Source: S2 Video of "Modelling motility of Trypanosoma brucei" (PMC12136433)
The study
The authors build a computer model of the parasite Trypanosoma brucei, with a deformable body and an attached beating flagellum, and compare its simulated motion with microscopy of living cells.

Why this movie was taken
It is the experimental recording of a real cell to set beside the simulations. It shows one cultured bloodstream-form cell (MiTat 1.6) in HMI-9 medium with 0.4% methylcellulose (viscosity 5 mPa·s), between slide and coverslip at room temperature (23 °C). Imaging is differential interference contrast (63x glycerin objective), so there is no fluorescent marker; grey shading reflects optical relief. In this form the body is slender and thins towards the anterior end; the flagellum starts near the posterior end, runs attached along the body, partly wrapped around it, and extends beyond the anterior end as a free segment. Single panel, 100 frames per second, printed clock 0 to 1000 ms. A white scale bar is at lower right; its length is not stated in the text available.

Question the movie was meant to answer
How do the position, orientation and shape of the cell body and flagellum change over time in a living cell?

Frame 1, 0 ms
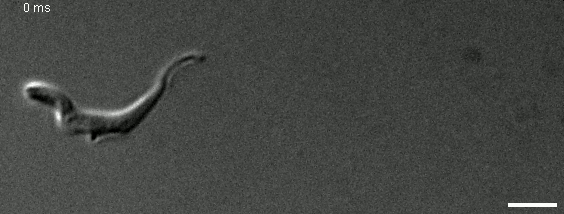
This is a single bloodstream-form trypanosome, whose flagellum and body work as one mechanical unit. From other work, dynein motors slide the doublets of a 9+2 axoneme, stiffened by a paraflagellar rod, and an attachment zone ties the flagellum to a body caged by subpellicular microtubules. The body therefore bends with every wave. In forward swimming, waves normally start at the anterior tip and run toward the posterior, pulling the cell tip-first; because the flagellum winds partly around the body, the cell also rotates. Methylcellulose raises the drag, and inertia is negligible at this scale, so the cell moves only while it keeps changing shape. The recording asks how body and flagellum deform, turn and travel together over one second.

At the start the cell is strongly deformed, consistent with active beating, though one frame cannot show wave direction. The blunt, thick posterior end is sharply kinked against the mid-body, which curves broadly the other way before thinning into the anterior end and a curved, threadlike tip, probably the free flagellum. The small projection on the outer side of the mid-body curve is probably attached flagellum seen edge-on as it crosses the flank. The medium ahead of the tip is empty, leaving the cell room to advance.

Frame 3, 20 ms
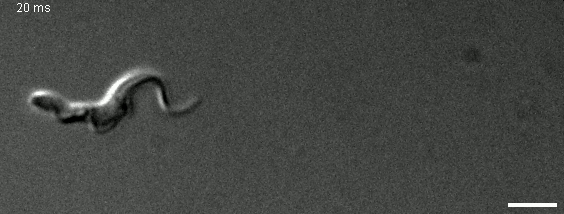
The flagellum is sending bends from its tip toward the posterior end, which gives the wave direction the first frame could not: this is the tip-to-base beat known to drive forward swimming. By 10 ms the gently curved tip has folded into a tight hook. By 20 ms that bend has moved back onto the thin anterior body, while a new bend of opposite sense has formed at the tip. Dynein activity has presumably switched to the opposing side of the axoneme there within about 10 ms.

The body yields to these forces: the anterior half arches, and the posterior kink, still sharp at 10 ms, largely opens by 20 ms. The projection on the mid-body flank widens into a rounded ridge, supporting attached flagellum bulging outward, although slight rolling of the cell could also expose it. The posterior end shifts only slightly, so shape has changed far more than position.

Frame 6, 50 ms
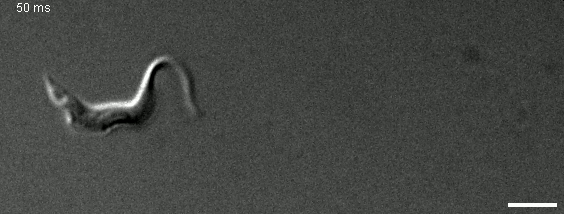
The flagellum keeps sending waves from tip to base, and the body transmits them unevenly: the thin anterior bends freely, while the thick posterior flattens each wave. The arch in the anterior half at 20 ms moves back onto the mid-body by 40 ms and is nearly straightened by 50 ms, probably because the wider microtubule cage is stiffer and drags more. The opposite bend follows it down the anterior body, and the tip reverses again at 40 ms, growing into a deep hook by 50 ms. The similar hook at 10 ms suggests a beat of roughly 30–40 ms, though one repeat is a weak estimate.

A thin line curving along the flank strengthens the reading of attached flagellum there. The projection shifts posteriorward until 40 ms, then holds as a corner where the posterior end has swung sharply aside. That end also changes from blunt to tapered, suggesting some rolling or out-of-plane tilt. Net advance remains small.

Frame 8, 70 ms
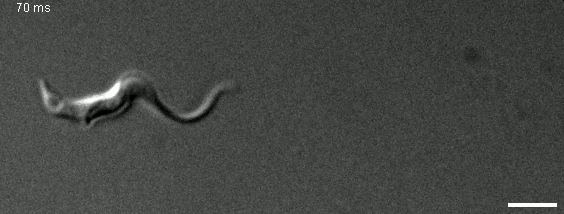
The flagellum starts its next reverse bend at the tip, and the tip-to-base wave train continues. By 60 ms the end of the deep hook has curled the opposite way; by 70 ms this bend has moved back from the tip and deepened into a broad trough, while the preceding arch has travelled down onto the thickening body and become lower. The same hook-then-reversal occurred at 10–20 ms, so a beat near 40 ms (about 25 per second) is now better supported.

The cell mainly lengthens: the tip swings far forward as the hook unfolds, but the posterior end stays almost in place, so this is not yet net advance.

The attached flagellum probably forms the thin line now standing clear of the flank. Its visible posterior end shifts backward along the body, so it is unlikely to be the fixed exit point from the flagellar pocket. A passing wave or rolling could explain it; the blurred arch suggests some out-of-plane bending.

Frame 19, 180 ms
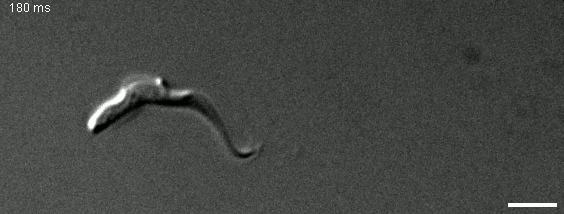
The trypanosome makes its first clear net advance, anterior end first, and its posterior half turns over. Over 110 ms its posterior end moves forward by about one scale-bar length, part of it from the old posterior kink unfolding, but the extended anterior also reaches further ahead. With inertia negligible, repeated tip-to-base waves probably pull the cell forward in small steps. The shape at 140 ms largely recurs at 180 ms, and the curled anterior at 120 ms recurs at 160 ms, strengthening the estimate of a 40 ms beat.

The posterior end is still upturned at 110 ms, lies nearly straight at 120–140 ms, and points the opposite way from 150 ms onward. In the same window the anterior swings sideways least: parts of it fade at 110 ms and return as compact, bright curls at 120 and 160 ms, as bends would look when their plane is seen edge-on. The flagellar line also fades from one flank while a sharp step appears on the opposite flank at 140 and 180 ms. Rolling explains these changes together. From other work, the beat is planar and the whole cell turns about its long axis (PMC3499580). The handedness of the turn cannot be read here.

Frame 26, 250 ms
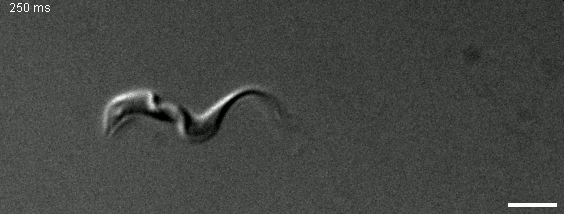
The trypanosome advances in regular beat-by-beat steps, with the tip-to-base wave still driving it. The anterior shapes at 180, 190 and 200 ms broadly return at 220, 230 and 240 ms, which makes the 40 ms beat (about 25 per second) more secure. Between matching phases, both cell ends lie further forward by roughly a fifth to two-fifths of the scale bar, so this is true displacement rather than unfolding. Each tip bend travels onto the mid-body and sharpens there; the thick posterior responds mostly by arching.

The step on the outer flank also moves toward the posterior end, most clearly from 240 to 250 ms, and similar steps recur on successive beats. It is probably attached flagellum deforming with the wave, so its appearance was weaker evidence of rolling than I suggested. By 220 ms a thin line borders the posterior's inner flank and persists to 250 ms. It may be proximal flagellum exposed by rolling, though a tilted body edge remains possible.

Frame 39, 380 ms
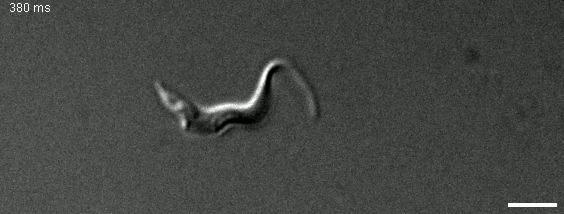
The trypanosome keeps beating tip to base while the cell rolls through a large part of a turn. Near 290–320 ms the anterior looks almost straight, carries a compact curl near its end at 300–310 ms, and swings sideways as little as it did near 110–150 ms, so its bends are probably seen edge-on rather than lost. The posterior end points the same way until about 300 ms, then reverses by 330 ms. The whole cell at 330 and 340 ms closely repeats its shape at 0 and 10 ms. This suggests one full turn in about 330 ms, or roughly eight beats, as reported for this parasite (8 ± 2 beats, PMC3499580). Handedness remains unreadable.

An arch near the tip at 340 ms lies on the thickening body by 360 ms, and a similar arch is back at 380 ms, supporting the 40 ms beat. The posterior end moves forward by about one scale-bar length. The leading end's reach hardly grows after 290 ms, so folding shapes the outline, but the cell's centre advances by a similar distance.

Flagellum-like relief becomes prominent on the flank opposite the earlier step. A projection there drifts posteriorward from 320 to 360 ms, more slowly than the anterior arch, as attached flagellum deforming the stiffer body might.

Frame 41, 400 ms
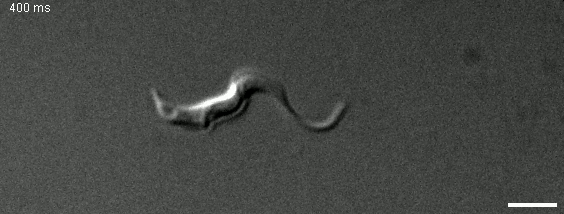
The flagellum completes the next part of its tip-to-base beat, and this phase lengthens the cell rather than advancing it. The arch just behind the tip at 380 ms travels back onto the thickening body by 400 ms and becomes lower, while an opposite bend begins at the tip by 390 ms and deepens into a trough. This resembles the shape at 360 ms, again fitting a 40 ms beat. The tip reaches forward by over half a scale bar, but the posterior end slips slightly backward, so the forward reach is mainly unfolding.

The arch's crest blurs at 400 ms, probably because that segment leaves the focal plane. Along the mid-body flank, the thin line of probable attached flagellum lengthens and stands clear, ending at a step that crosses the body. Rolling or a passing wave could expose it; the step may be where the flagellum winds over the body. The sharp posterior corner has also smoothed into a hook, showing that the thick end still deforms.

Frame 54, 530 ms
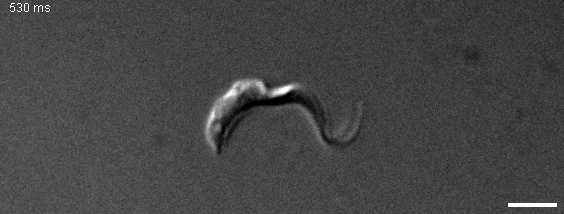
The trypanosome turns its thick posterior half over again while the flagellum keeps beating tip to base. The posterior hook present at 400 ms shortens by 440 ms and points the opposite way by about 460 ms; by 490 ms that end tapers and the body forms one arch. The new orientation persists through the following waves, so it is not one wave's bend. Rolling is the likeliest cause: the flagellar line on the mid-body's inner flank is lost while a step appears on the outer flank. Tilt or passive bending could contribute.

The anterior swings least at 410–460 ms. It fades in part at 420 ms, looks nearly straight at 440 ms and carries a compact curl at 460 ms, as though its beat plane were again edge-on. The cell at 440 ms closely repeats the shape at 150 ms, so the same rolled view has returned after roughly 300 ms. The broad in-plane shape at 490 ms nearly returns at 530 ms, keeping the 40 ms beat.

The posterior end moves forward by about one scale-bar length and the tip by only about a third, so part of this is unfolding and reorientation. The cell's centre still gains about three-quarters of a scale bar.

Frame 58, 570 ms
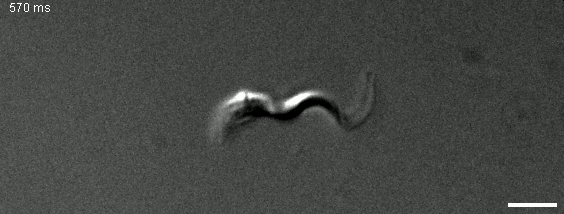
The trypanosome completes one tip-to-base beat, and its posterior end rocks back and forth while the anterior gains little. The trough near the tip at 530 ms travels more than one scale bar, reaching the mid-body by 570 ms. It slows and becomes shallower on the thickening body, presumably because that part is stiffer and drags more. A new trough then sits near the upturned tip, repeating the 530 ms phase and again fitting a 40 ms beat.

As the anterior unfolds at 550 ms, the posterior end slips back about a third of a scale bar, then returns by 570 ms. With negligible inertia, opposing drag forces could produce this recoil. Matching anterior bends gain only about a fifth of a scale bar.

The outer-flank step moves posteriorward from 540 ms, and another forms behind the incoming trough, supporting attached flagellum deformed by each wave. The posterior blurs at 570 ms, suggesting out-of-plane tilt. A line beside the posterior's inner flank is faint at 530 ms and clear by 560 ms, as it was at 220–250 ms, and the whole cell at 570 ms closely repeats its shape at 220 ms. The same view returning after about 350 ms fits one full turn, which would again expose the proximal flagellum.

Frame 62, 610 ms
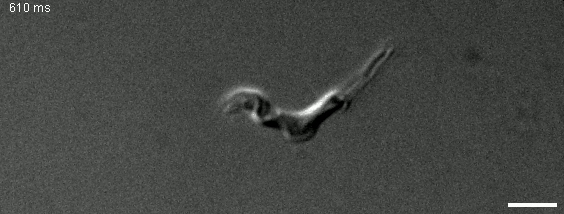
The trypanosome's beat plane probably rolls toward the line of sight, so the anterior looks straight while the cell keeps advancing. The trough near the tip at 570 ms travels posteriorward by about one scale bar, then nearly stalls on the thick body at 600–610 ms. It stays deep there, unlike the previous trough. Stiffness and drag may not always flatten a wave, or rolling may bring a standing curve of the body into profile.

A reverse bend appears at the tip at 590 ms, but by 600 ms the anterior looks almost straight and points out to one side, and at 610 ms its relief is broken along its length. Much the same view, with a straight front, steps on opposite flanks and a band across the body, appeared at 290–300 ms, just before the posterior reversed. Bending seen edge-on is therefore likelier than a pause, and the failure of the 570 ms shape to return at 610 ms need not mean an irregular beat. The cell's centre moves forward by about a quarter of a scale bar, much as in other beats.

Steps on opposite flanks both move posteriorward and slow; the rear one becomes a band across the body. Attached flagellum winding over the body could cause this, as could local twisting. The posterior end draws up but moves forward only slightly.

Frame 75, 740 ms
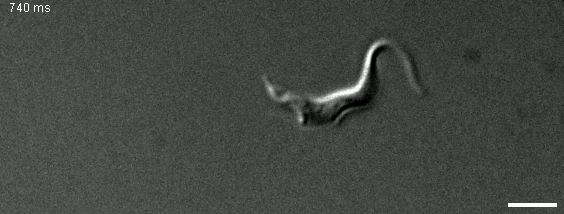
The trypanosome passes through the edge-on view and returns to a broad tip-to-base beat, while its posterior half turns over again. A compact curl near the tip at 630 ms shows that the flagellum is still bending; an arch lies farther back by 650 ms. The 680 ms shape largely returns at 720 ms and the 700 ms shape at 740 ms, supporting the 40 ms beat. Between the latter pair, both ends gain about a fifth to a quarter of a scale bar, so this is true displacement. The anterior no longer points out to one side, so the 610 ms posture was transient, not a lasting turn.

The posterior is still arched at 610 ms, draws nearly level by 630–650 ms, becomes blunt and kinked outward by 660–680 ms, and is a tapered, upturned end by 690–700 ms, where it stays. At 660 and 670 ms the cell resembles its shapes at 0 and 10 ms and at 330 and 340 ms. The same view returning about every 330 ms makes rolling more likely than tilt alone.

The flagellar line on the outer flank and a corner behind it recur at 700 and 740 ms, probably because each wave similarly deforms the attached flagellum and body. The arch blurs at 720 ms, consistent with out-of-plane bending.

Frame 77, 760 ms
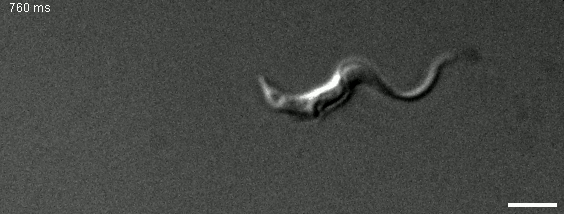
The flagellum sends its next reverse bend from the tip, and this half-beat stretches the cell more than it advances it. By 750 ms the downturned tip has curled up, and by 760 ms this bend has become a broad trough behind it. The preceding arch travels back more than half a scale bar onto the thickening body and flattens. The tip reaches forward by a similar distance, while the posterior end slips very slightly back, consistent with drag-balanced recoil.

The arch blurs and shows a doubled edge at 760 ms, as one beat earlier at 720 ms, so out-of-plane bending probably recurs at this phase.

The posterior corner shrinks by 750 ms and is smoothed away by 760 ms. Meanwhile, the rear end of the flank line shifts posteriorward and a new step forms there. This favours successive wave-driven deformations of attached flagellum and body over a fixed anatomical landmark. The posterior keeps its upturned taper, so no further turnover is evident.

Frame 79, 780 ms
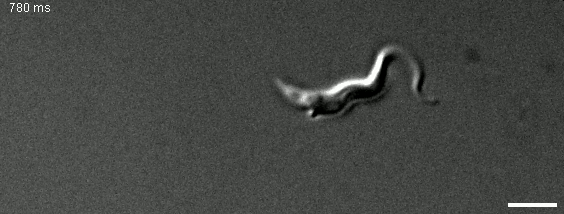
The trypanosome completes the other half of its beat by folding at the front and drawing its rear forward. By 770 ms the upturned tip has swung down into an arch, and by 780 ms its end begins to turn outward again, starting the next bend. The trough ahead of this travels almost one scale bar toward the posterior, sharpening into a corner where it meets the thicker body. The downturned anterior returns about 40 ms after 740 ms, again fitting the beat period.

The posterior end gains about a third of a scale bar while the tip draws back by a similar distance. The cell therefore mostly shortens, reversing the previous stretch, so this is not yet net advance.

The flank line lengthens forward beneath the trough, probably because the passing wave lifts attached flagellum clear of the body. Its rear corner barely moves through the medium as the posterior end approaches, so it shifts rearward along the body. The posterior kink also straightens slightly. The doubled arch edge disappears, consistent with that segment returning to focus.

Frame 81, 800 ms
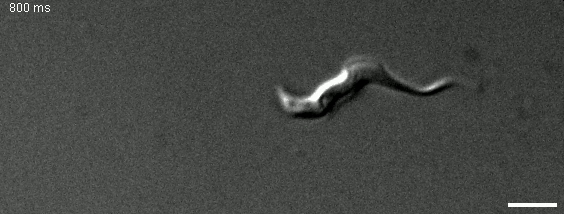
The trypanosome stretches its anterior again and retains its rear's earlier gain, completing another 40 ms tip-to-base beat. The outward turn at the tip becomes a deep trough by 790 ms, which shifts back and shallows by 800 ms. The arch behind it travels over half a scale bar onto the thickening body and lowers, broadly repeating the 760 ms shape. Its crest again blurs and doubles, strengthening the case for out-of-plane bending at this phase. The tip unfolds forward, but its faint end at 800 ms makes its net gain uncertain.

The posterior slips back slightly at 790 ms, then recovers. Relative to 760 ms, it is about a third of a scale bar ahead, though steeper bending of that end accounts for some of this gain.

The older trough flattens on the thick mid-body. The rear corner disappears while a new step moves posteriorward, and the flank line shortens and fades, probably as attached flagellum settles against the body or tilts away. The steeper posterior could mark early rolling, but bending is sufficient to explain it.

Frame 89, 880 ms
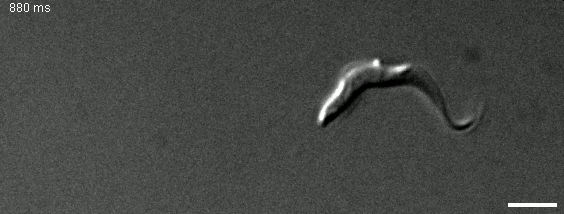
The trypanosome turns its posterior half over again while the tip-to-base beat continues. The posterior end, upturned until 810 ms, straightens by 830 ms, points the opposite way by 840 ms and stays so through later waves. The flagellar line on the inner flank disappears as a step appears on the outer flank, so rolling is likely; the steep posterior at 800 ms was probably its onset. Turnovers in this direction also occurred near 130 and 440 ms, and the opposite ones near 325 and 655 ms, so the cell probably makes a full turn about every 345 ms, although single intervals vary from about 310 to 390 ms. Handedness remains unresolved.

The anterior swings least at 800–850 ms: at 810 ms a stretch behind the curled tip vanishes, and at 830 ms the front looks straight, as though the beat plane were edge-on once more. The upturned tip of 840 ms returns at 880 ms as a deeper hook, so timing fits the 40 ms beat while the shape broadens, probably as the beat plane turns back into view.

The outer-flank step shifts posteriorward from 830 to 850 ms, and another does so from 870 to 880 ms, consistent with attached flagellum deforming on each wave. The posterior gains nearly one scale bar and the cell's centre about three-quarters, combining advance with reorientation.

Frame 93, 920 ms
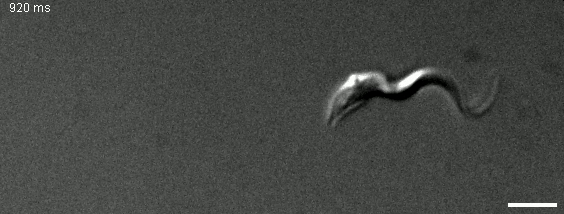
The trypanosome completes one full tip-to-base beat and gains a small true advance. The deep hook near the tip at 880 ms travels posteriorward at a nearly steady pace, covering well over one scale bar to reach the mid-body by 920 ms. It stays sharp where the thin anterior joins the thicker body and shallows only in the last 10 ms, presumably as stiffness and drag rise. A reverse bend follows at 900–910 ms, then a new hook at 920 ms, matching the 880 ms phase and the 40 ms beat. Between these phases both ends gain about a fifth to a third of a scale bar, after the posterior briefly recoils at 900 ms.

The outer-flank step moves rearward from 890 ms, again fitting attached flagellum deformed by the wave. By 910 ms a thin line stands off the posterior's inner flank while that end broadens and dulls, probably because rolling exposes proximal flagellum, though tilt could contribute. The same line accompanied this posterior orientation at 220–250 and 530–570 ms, and the cell at 920 ms repeats its shape at 220 and 570 ms. Two returns of this view, each after about 350 ms, support steady rolling.

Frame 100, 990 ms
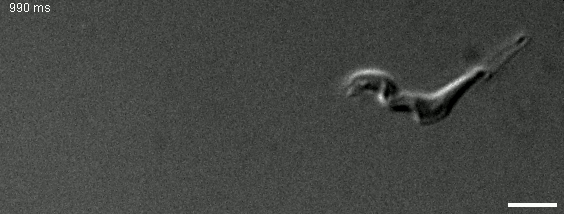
The trypanosome completes one tip-to-base beat, then its anterior straightens and points out to one side, as it did near 290 and 610 ms. The tip hook at 920 ms becomes a trough on the anterior body by 940 ms, and a similar hook returns at 960 ms, matching the 40 ms beat. The posterior gains about a quarter of a scale bar, but the hook barely gains forward, so this beat partly shortens the cell.

The next trough stays deep but slows against the thick body at 980–990 ms. Steps form on opposite flanks, and the rear one becomes a band across the body, probably where attached flagellum winds over it or the body twists. This is the third appearance of the same combination, after about 290–300 and 600–610 ms. Its spacing of roughly 310 and 380 ms is close to the rolling period of about 345 ms. The straight anterior is therefore probably bending seen edge-on, not a pause, and its doubled outline fits out-of-plane bending. The posterior also foreshortens into a blunt hook by 990 ms. Another turnover may be starting, because the two earlier views of this kind came just before the posterior reversed, though tilt could explain it.

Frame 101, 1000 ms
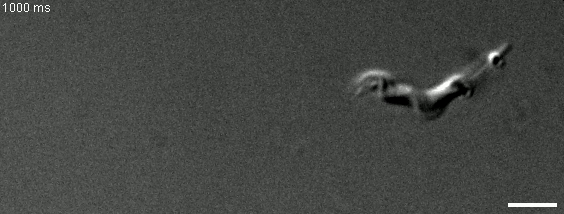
The trypanosome's anterior flagellum is still beating and now bends partly along the viewing axis. Within 10 ms the straight front at 990 ms becomes a compact curl just behind the tip, while the stretch behind it fades and a short step juts from the lower flank. This makes a pause at 990 ms unlikely. Similar curls followed the straight front at 300 and 630 ms, supporting a beat plane seen edge-on at this point in each turn. The curl comes 40 ms after the 960 ms hook, so it fits the beat period, although its shape differs.

The tip draws back about a third of a scale bar and the posterior end moves forward less than half as far. The cell therefore mainly shortens, partly through foreshortening. The deep trough nearly holds its place against the thick body but becomes shallower. The band behind it also stays almost fixed in the medium, perhaps where attached flagellum winds over the body.

The posterior stays hooked but blurs, consistent with tilt or early rolling. The recording ends before another turnover can be seen, but it has covered nearly three turns at about 345 ms each.

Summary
The trypanosome swims tip-first because its flagellum repeatedly sends bends from the anterior tip toward the posterior, and the attached body bends with them. From other work, dynein drives these bends; with inertia negligible, the cell moves only while it changes shape. The direction is visible by 20 ms, when a tip hook moves back onto the body. Matching shapes (180 and 220, 700 and 740 ms) give a beat near 40 ms, about 25 per second, throughout the second.

The thin anterior bends strongly, while the thick posterior usually slows and flattens each wave. Each beat alternately stretches and shortens the cell, leaving an average gain of about a quarter of a scale bar. Over one second the cell moves forward by about six and a half scale bars, roughly one and a half times its extended length in projection, on a fairly straight path. It also rolls: the posterior reverses near 125, 325, 435, 655 and 825 ms, and whole-cell views recur (0, 330 and 660 ms; 220, 570 and 920 ms), giving about one turn per 345 ms, or nearly nine beats. Published values for this parasite are 2.8 ± 0.4 turns per second and 8 ± 2 beats per turn, with a slower beat of about 18 per second (PMC3499580).

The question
The movie answers this largely. Position is clear: the cell advances in small steps, with posterior recoil (550, 900 ms), between 0 and 1000 ms. In-plane shape is also clear: bends travel from tip to mid-body (530–570, 880–920 ms), while stretching and folding alternate (740–780 ms). Orientation is mostly answered. The heading stays similar, because the sideways anterior postures near 290, 610 and 990 ms are transient, and the rolling period follows from recurring views; the handedness of the roll is unreadable here. Flagellum shape is incomplete, because segments leave focus (120, 460, 810, 1000 ms) and the attached part is rarely distinct from the body. A simulation can be compared with this cell on speed, beats per turn and projected shape.

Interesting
1. The anterior swings widely, then looks nearly straight or curled end-on near 130, 310, 440, 620 and 820 ms, about every 170 ms, which is half the rolling period. A roughly planar beat fixed to a rolling cell would do this, and the study's reference simulation (S1 Video) also shows its flagellum almost straight twice per turn. Confidence is moderate to high for one cell. Fast volumetric imaging of a labelled flagellum would test it.

2. The posterior does not reverse at even intervals: successive reversals are 110 to 220 ms apart although the mean turn is regular. The roll rate may vary, or the bent posterior may be reshaped by each wave as it turns; these cannot be separated here. Longer recordings of many cells, with an off-axis body marker, could do so.

3. Deep bends seem to stall on the thick body at 600–610 and 980–990 ms, each beside a band across the body and a straight-looking anterior, and a similar view appears at 290–300 ms. Because this view returns with the roll, a standing curve of the body coming into profile may explain it as well as a stalled wave or a twist; the cause is a guess. Three-dimensional curvature would decide.

4. Flank steps move posteriorward with successive waves, sometimes more slowly than the anterior bends, so they are probably deformations of attached flagellum rather than fixed landmarks. Confidence is moderate. Labelling the paraflagellar rod and attachment zone would test this; varying viscosity would show whether drag sets the speed.

